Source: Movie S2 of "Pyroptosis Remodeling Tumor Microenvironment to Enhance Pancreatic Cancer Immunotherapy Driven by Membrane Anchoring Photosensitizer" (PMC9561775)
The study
The authors treat two mouse pancreatic cancer cell lines, KPC and Panc02, with TBD-3C, a photosensitizer designed to sit in the cell membrane and generate reactive oxygen species when illuminated. They test how the cells respond to the light treatment and how immune cells and tumours are then affected.

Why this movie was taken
It is real-time tracking of cell shape in culture after TBD-3C (10 µM) treatment and under light, which the methods give as "white light (405 nm, 8%)", on a Leica SP8 confocal microscope. One movie each for KPC and Panc02 seems likely; by the order in the text this one is probably Panc02, but neither the caption nor the frames name the line. Single grey transmitted-light (bright-field) panel; no fluorescent marker is shown. The printed clock runs from 5:03:52 PM to 10:01:52 PM (298 min, 299 frames, so about 1 min per frame). Scale bar 25 µm.

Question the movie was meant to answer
Does the shape of the cells and of their plasma membrane change after photosensitizer treatment under light, and if so how and when?

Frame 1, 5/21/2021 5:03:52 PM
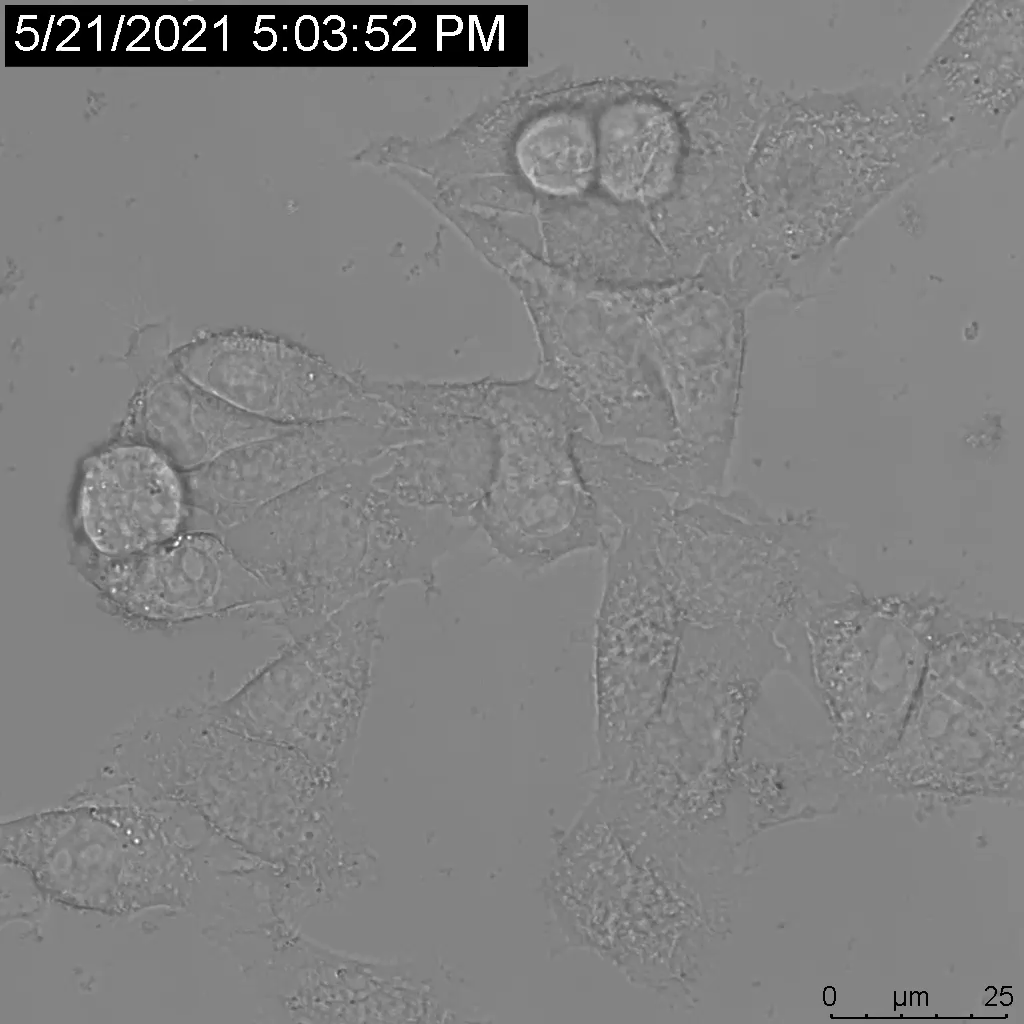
These are mouse pancreatic cancer cells growing as a loose, adherent sheet, and at the start they look alive and mechanically intact. Each flattened cell is held open by adhesions to the substrate and an actin cortex pulling beneath the plasma membrane. The smooth, inward-curving free edges strung between anchor points show that tension, and thin lamellae and fine spikes still reach onto bare substrate. Neighbours meet along narrow borders, many nuclei show distinct nucleoli, and the cytoplasm is granular with organelles and vesicles. Without a label, contrast comes from refractive index and thickness, so thin, spread cells look faint.

Three cells are round and thick. The touching pair, each about 12–14 µm across, is probably two daughters of a recent division, and the single one may be in mitosis; loosely attached or dying cells are alternatives.

The experiment asks what happens when TBD-3C, designed to lodge in the membrane, makes reactive oxygen species under light. Oxidised lipids and proteins could make that membrane leaky or loosen it from the cortex. In other cells, swelling with large balloons suggests lytic death, whereas shrinkage and fragmentation suggest apoptosis. I see no ballooning or widespread retraction yet, so this frame serves as the baseline, although drug exposure may already have begun.

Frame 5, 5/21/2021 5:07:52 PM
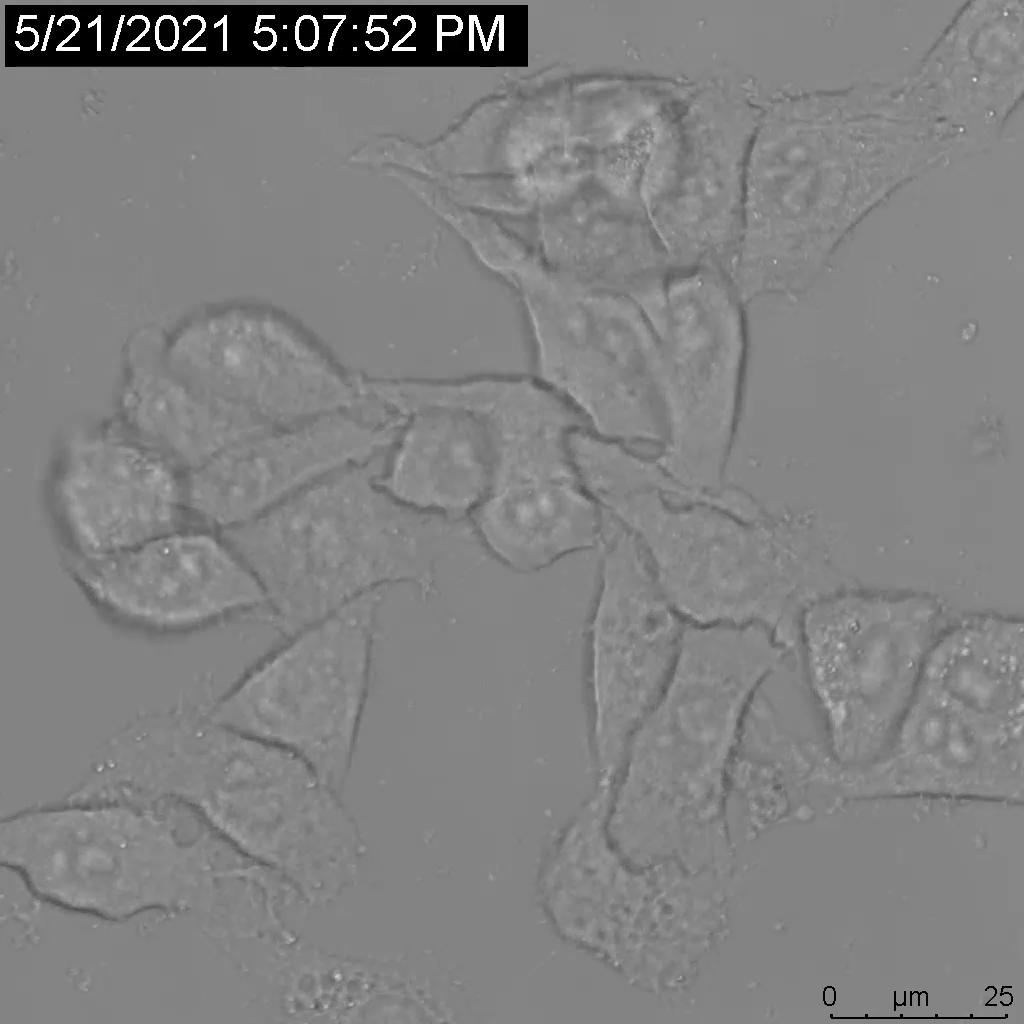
The cells are still attached and joined to the same neighbours, and the first signs that their plasma membranes are giving way are tentative. The taut free edge beneath the upper group, straight at the start, now bows outward as a small smooth lobe, and the flat flap at the centre-right border has become a low dome. Smaller lobes sit beside the upper cell of the left cluster, where a thin spiky flap lay, at a border tip in the centre of the sheet and in the lower-left group. These could be early blebs, where the membrane lifts off its actin cortex, as oxidative damage can cause, but ordinary lamella folding would look similar.

Many cells also appear thicker, with stronger borders and less visible granularity. That might mean early water uptake, but substrate debris and the round cells blur together, so a focus shift probably explains much of it, including the apparent loss of fine spikes. Most other free edges stay tense, so contractility and adhesion largely hold. I see no large balloons, fragmentation or detachment, so neither mode of death is supported yet.

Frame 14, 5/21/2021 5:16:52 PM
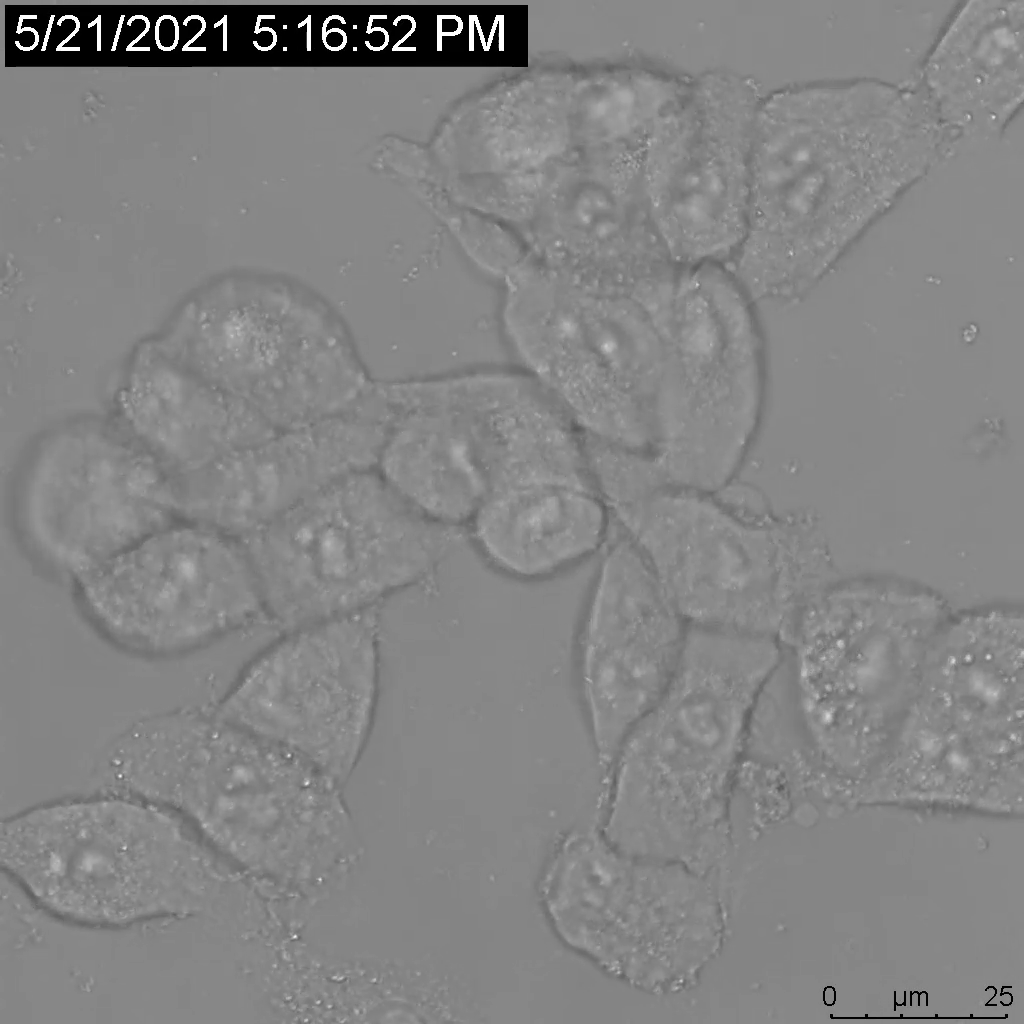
The cells are now rounding up and probably swelling across the sheet, as if water is entering faster than they can expel it. Inward-curved free edges have become straight or bulging: the right-hand cell of the upper pair now bows outward, and the small angular cell at the centre has become a smooth oval. The left cluster's round cell has broadened and grown paler, and the upper group's touching round pair has lost its tight bright rims for wider, paler mounds, consistent with diluted cytoplasm, though height keeps these cells out of focus. The outlines persist after focus recovers, so they are real.

Oxidised, leaky membranes would admit ions, with water following. Weakening of adhesions or cortex could also contribute, but outward expansion with most contacts retained argues against simple retraction.

The small lobes of the left cluster, the central border tip and the lower-left group are no longer distinct, so they were not lasting blebs. The lobe beneath the upper group and the centre-right dome instead last throughout these minutes, and the first fills out into a broad lens. They are the better bleb candidates, but I see no large balloons or fragmentation.

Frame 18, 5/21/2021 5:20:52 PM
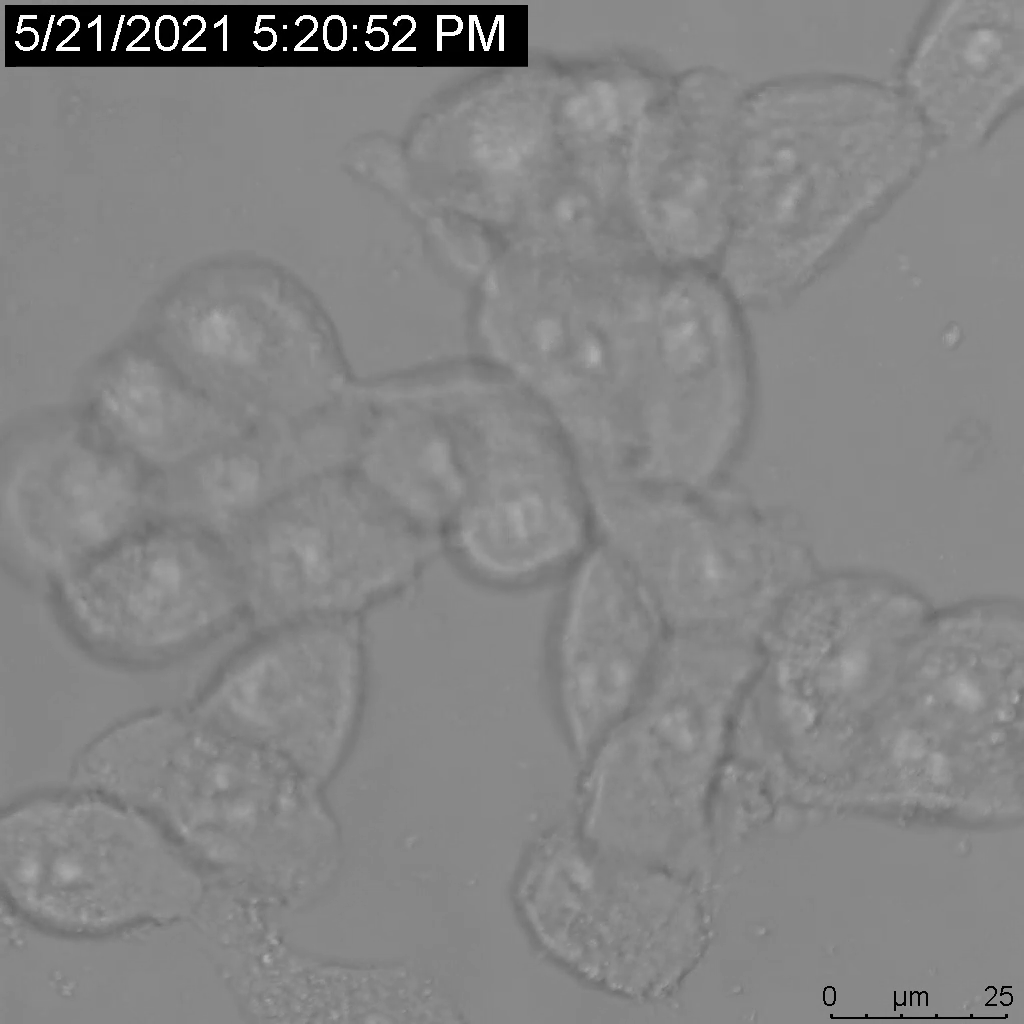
The cells are holding their rounded, probably swollen state, with at most a small further gain in bulge, so these four minutes show no sudden membrane failure. The right-hand cell of the upper pair stays bowed outward, and the middle cell of the lower-left group now has a smoother, fuller margin. Granules and substrate debris blur together as focus shifts late in the interval, so fading cytoplasm and faint borders cannot be read as dilution or cell fusion.

The sharper minute at 5:17 shows that membrane is already lifting locally: a faint pale dome and a smaller round lobe stand on the left cluster's outer edge, and the lobe beneath the upper group and the centre-right dome are clear. The last two survive as blurred outlines at the end, so they have left focus rather than retracted.

The response is uneven: the large upper-right cell keeps its straight free edge, so its cortex and adhesions probably still carry tension. Neighbours remain joined and nothing has detached, which fits a slow leak that volume control partly offsets, although ion entry is not measured here. Neither lytic ballooning nor apoptotic fragmentation is visible.

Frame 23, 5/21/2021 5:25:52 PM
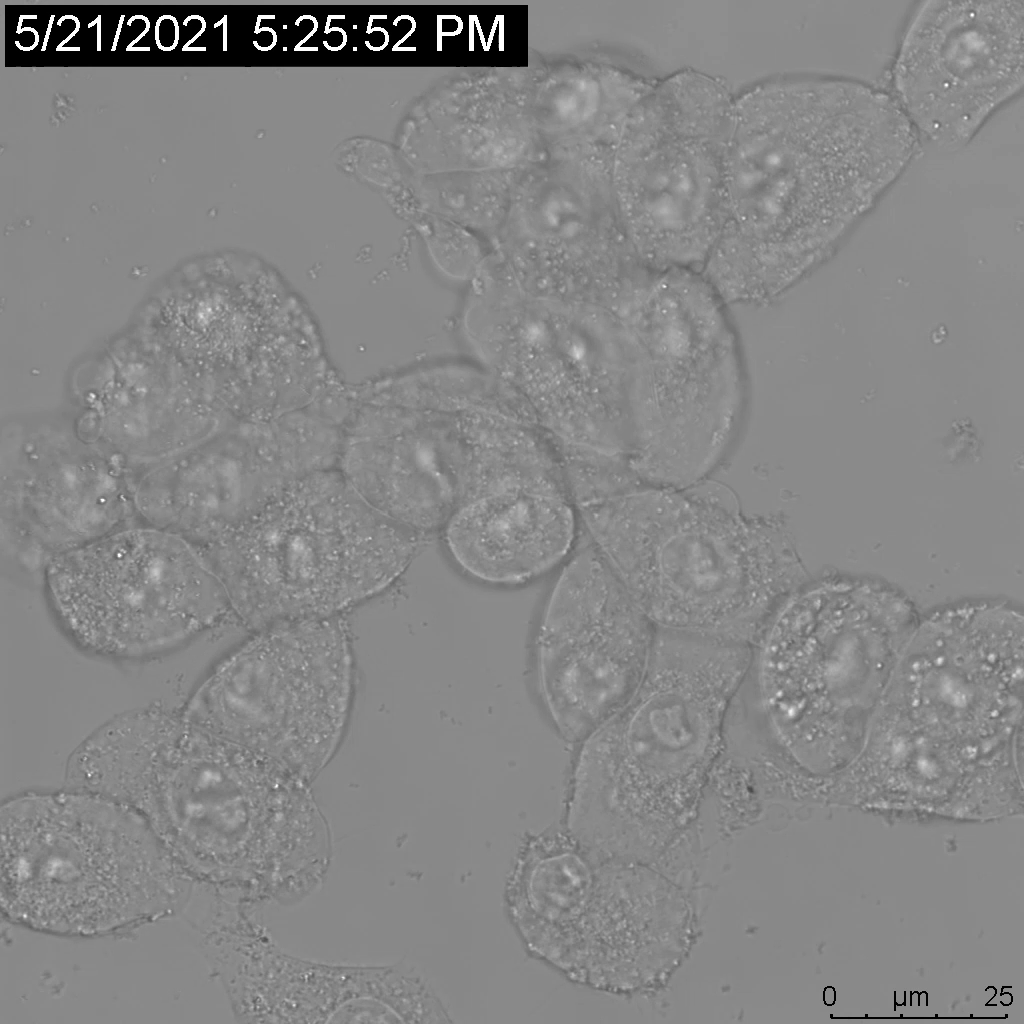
The cells are still swollen and rounded, and small clear blebs are now convincing, which suggests that the plasma membrane is lifting off its actin cortex in places. Two smooth, nearly granule-free lobes sit along the outer edge of the left cluster, a thin-walled dome stands at the centre-right border, and the lobe beneath the upper group has become a rounded bleb about 10 µm across its base. All four can be followed as dim outlines before focus sharpens in the last two minutes, at sites where fainter lobes already stood around 5:17. They therefore formed gradually over many minutes and none has been pulled back.

The spindle-shaped cell at the centre has broadened modestly, consistent with continued water entry or weakening adhesion. In the right-hand group, one cell has a closed oval outline and both contain coarse, refractile vesicles, perhaps lipid droplets or swollen endosomes; some were already visible, so they are not clearly a response.

Nuclear outlines, nucleoli and dense granules remain, so I see no sign of wholesale rupture or apoptotic fragmentation.

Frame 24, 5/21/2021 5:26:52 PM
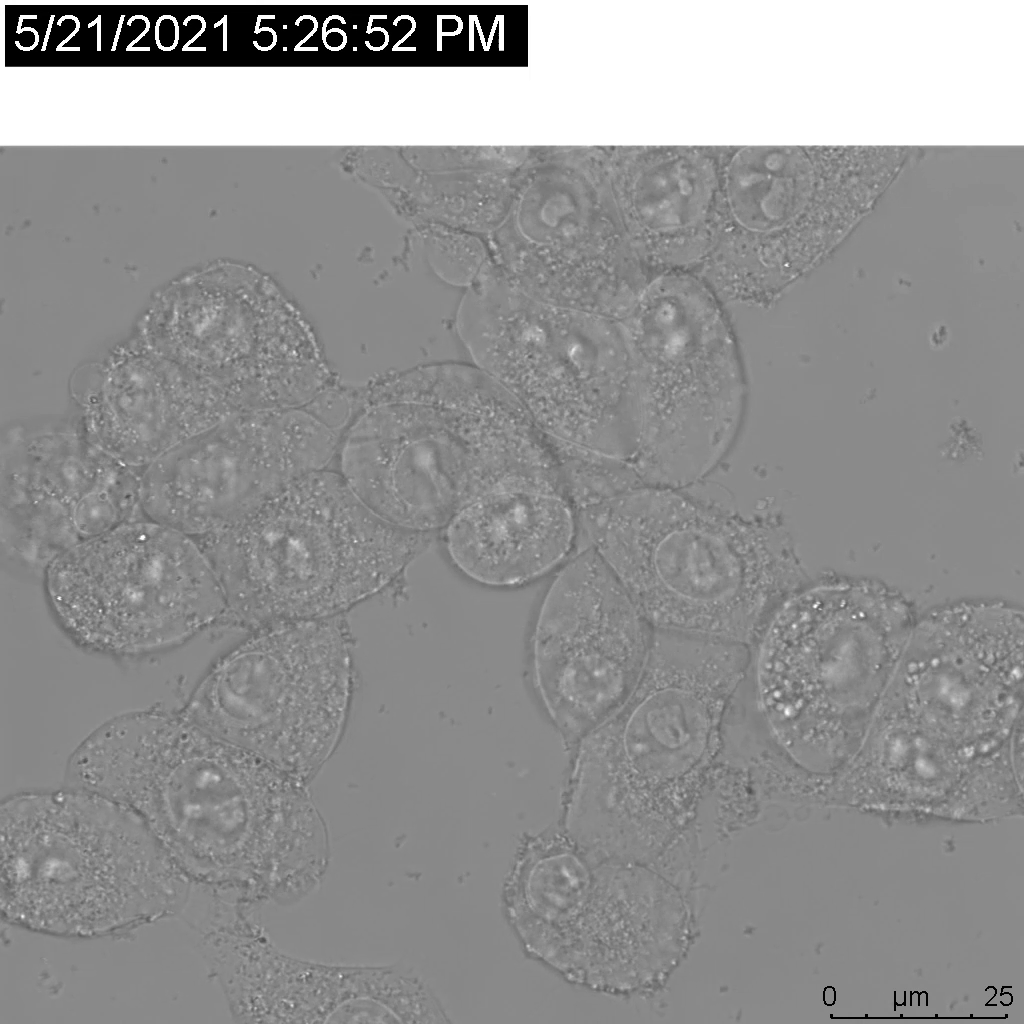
The cells keep their swollen, rounded shapes and shared borders over this minute, so the leak, if that is the cause, is still gradual rather than catastrophic. Most of the apparent change is a refocus that brings nuclei and inner borders into view, and the uppermost cells were not recorded.

The sharper view shows smooth, closed nuclear envelopes around distinct nucleoli, with granules still held in the cytoplasm. I see no apoptotic nuclear fragmentation, but newly visible nuclear rims do not demonstrate nuclear swelling.

The pale lobe on the outer edge of the left cluster and the centre-right dome both persist with thin, continuous rims, which supports real blebs held by intact membrane. Only the left cluster's smaller lobe is no longer distinct, and refocusing could explain that. A smooth, round body about 6 µm across now stands out in the leftmost cell; it could be a bleb seen from above, a vacuole or a structure previously out of focus, so I cannot call it new.

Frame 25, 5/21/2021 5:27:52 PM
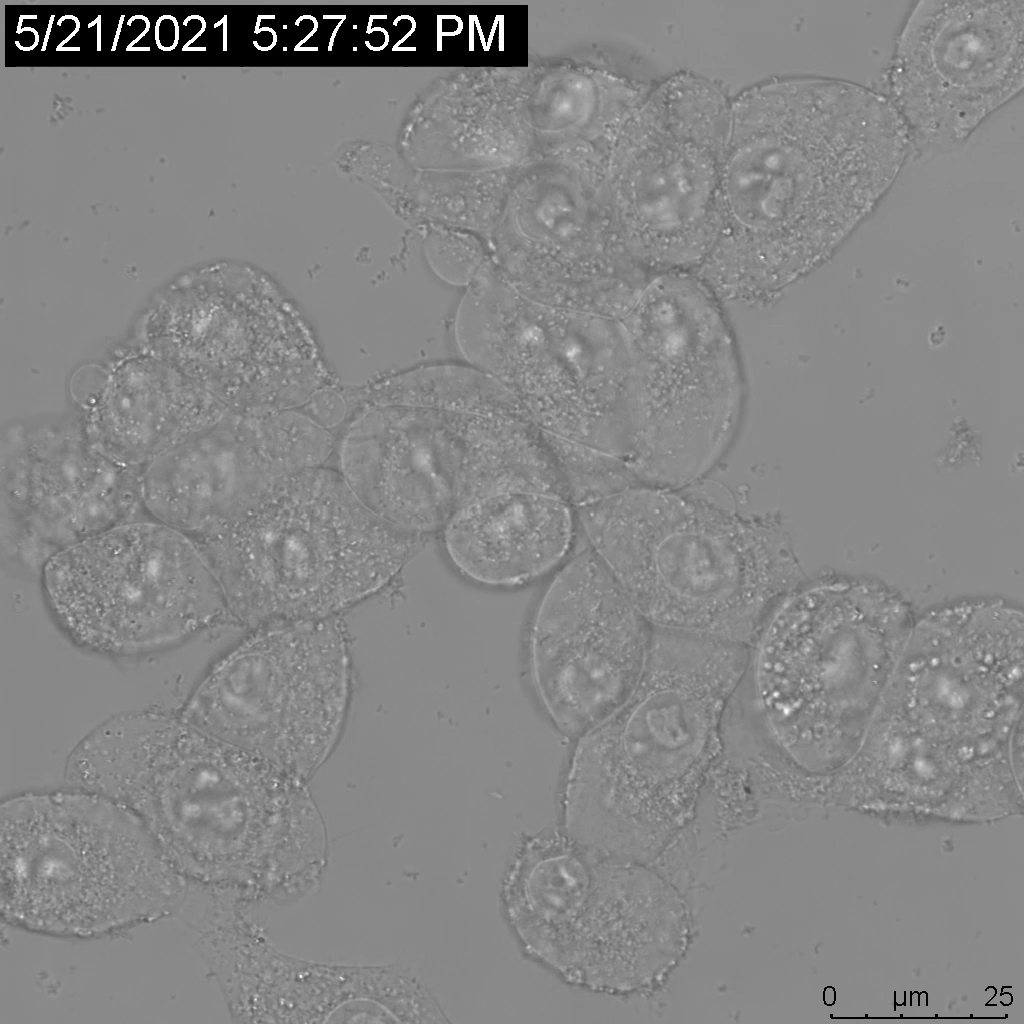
The cells gain little volume in this minute, but the left cluster shows more clearly that membrane is bulging away from its cortex. The persistent lobe on its outer edge, about 6 µm across, now has a thin, nearly circular rim and almost no granules inside. That shape fits a fluid-filled bleb rounded by internal pressure, with organelles held back at its neck. A second pale lobe, in the gap between this cluster and the central cell, also shows a rounded rim, though a patch was already there, so sharper focus may have revealed it rather than growth.

The round body in the leftmost cell is no longer distinct, so it was probably caught by the focal plane and is weak evidence for a new vacuole or bleb.

The uppermost cells are visible again, full-bodied and still joined, with nuclei and granules retained. The blebs remain small and local, so the membrane is probably yielding at weak spots while most cells still hold together; leakage itself is not measured.

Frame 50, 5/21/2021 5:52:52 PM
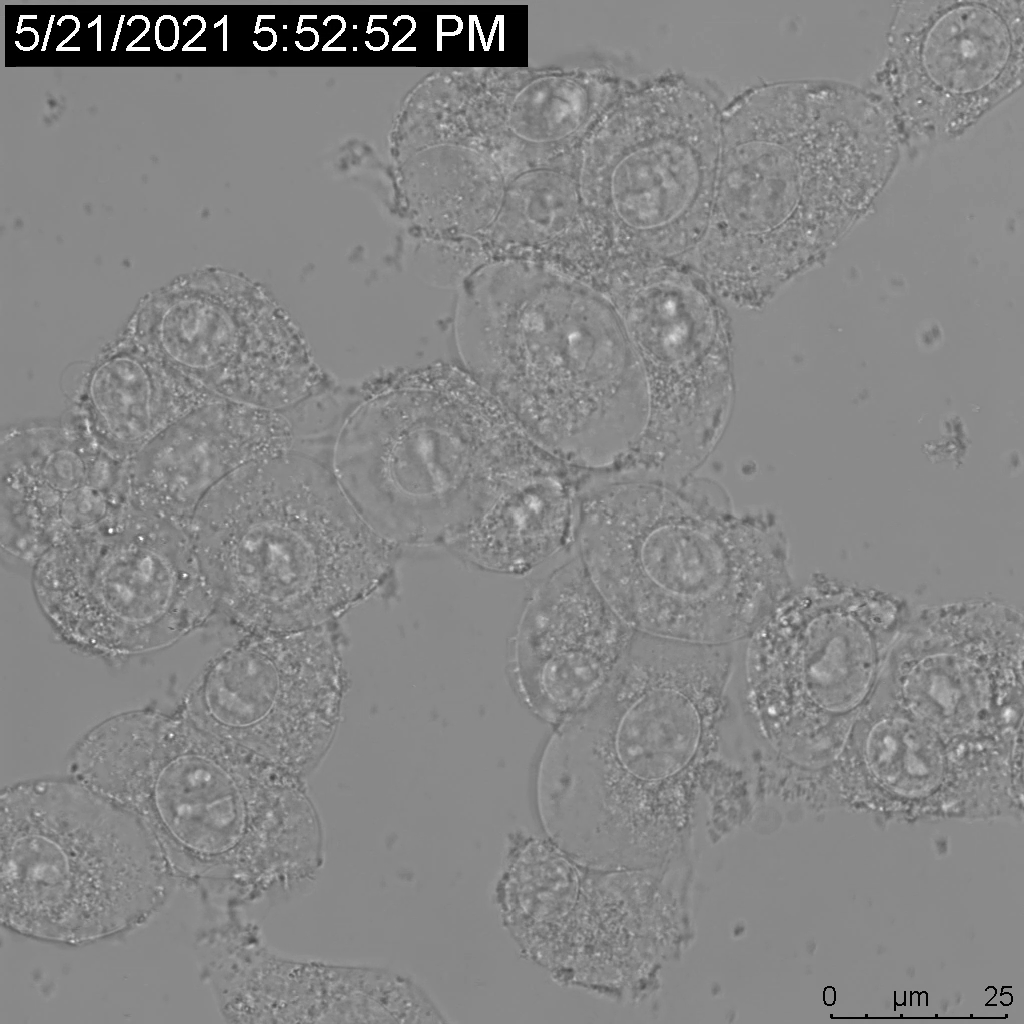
The cells are now diverging: some keep filling with fluid while others lose volume. The lower-centre cell has pushed out a broad, nearly granule-free bulge, with its granules gathered beside the nucleus. In the upper group, a straight internal border bends upward from about 5:37, and by 5:43 a clear, closed body about 15 µm wide has rounded up beneath it. The left cell of the upper pair is a tense oval, as if water is separating cortex from organelles.

The small central cell swelled at first, then from about 5:42 became smaller and irregular. Between about 5:42 and 5:46 the middle cell of the left cluster also shrinks to a wedge as its lower neighbour bulges into it, and the right cell of the upper pair narrows beside its swollen partner. Compression by swelling neighbours fits all three; membrane rupture or ion loss could also contribute, and no dye reports leakage.

The left cluster's outer bleb dims but keeps a closed rim near 5 µm, so membrane still bounds it, and a round body persists in the leftmost cell. Nuclei remain closed and unfragmented, which argues against late apoptosis; their sharper rims partly reflect focus.

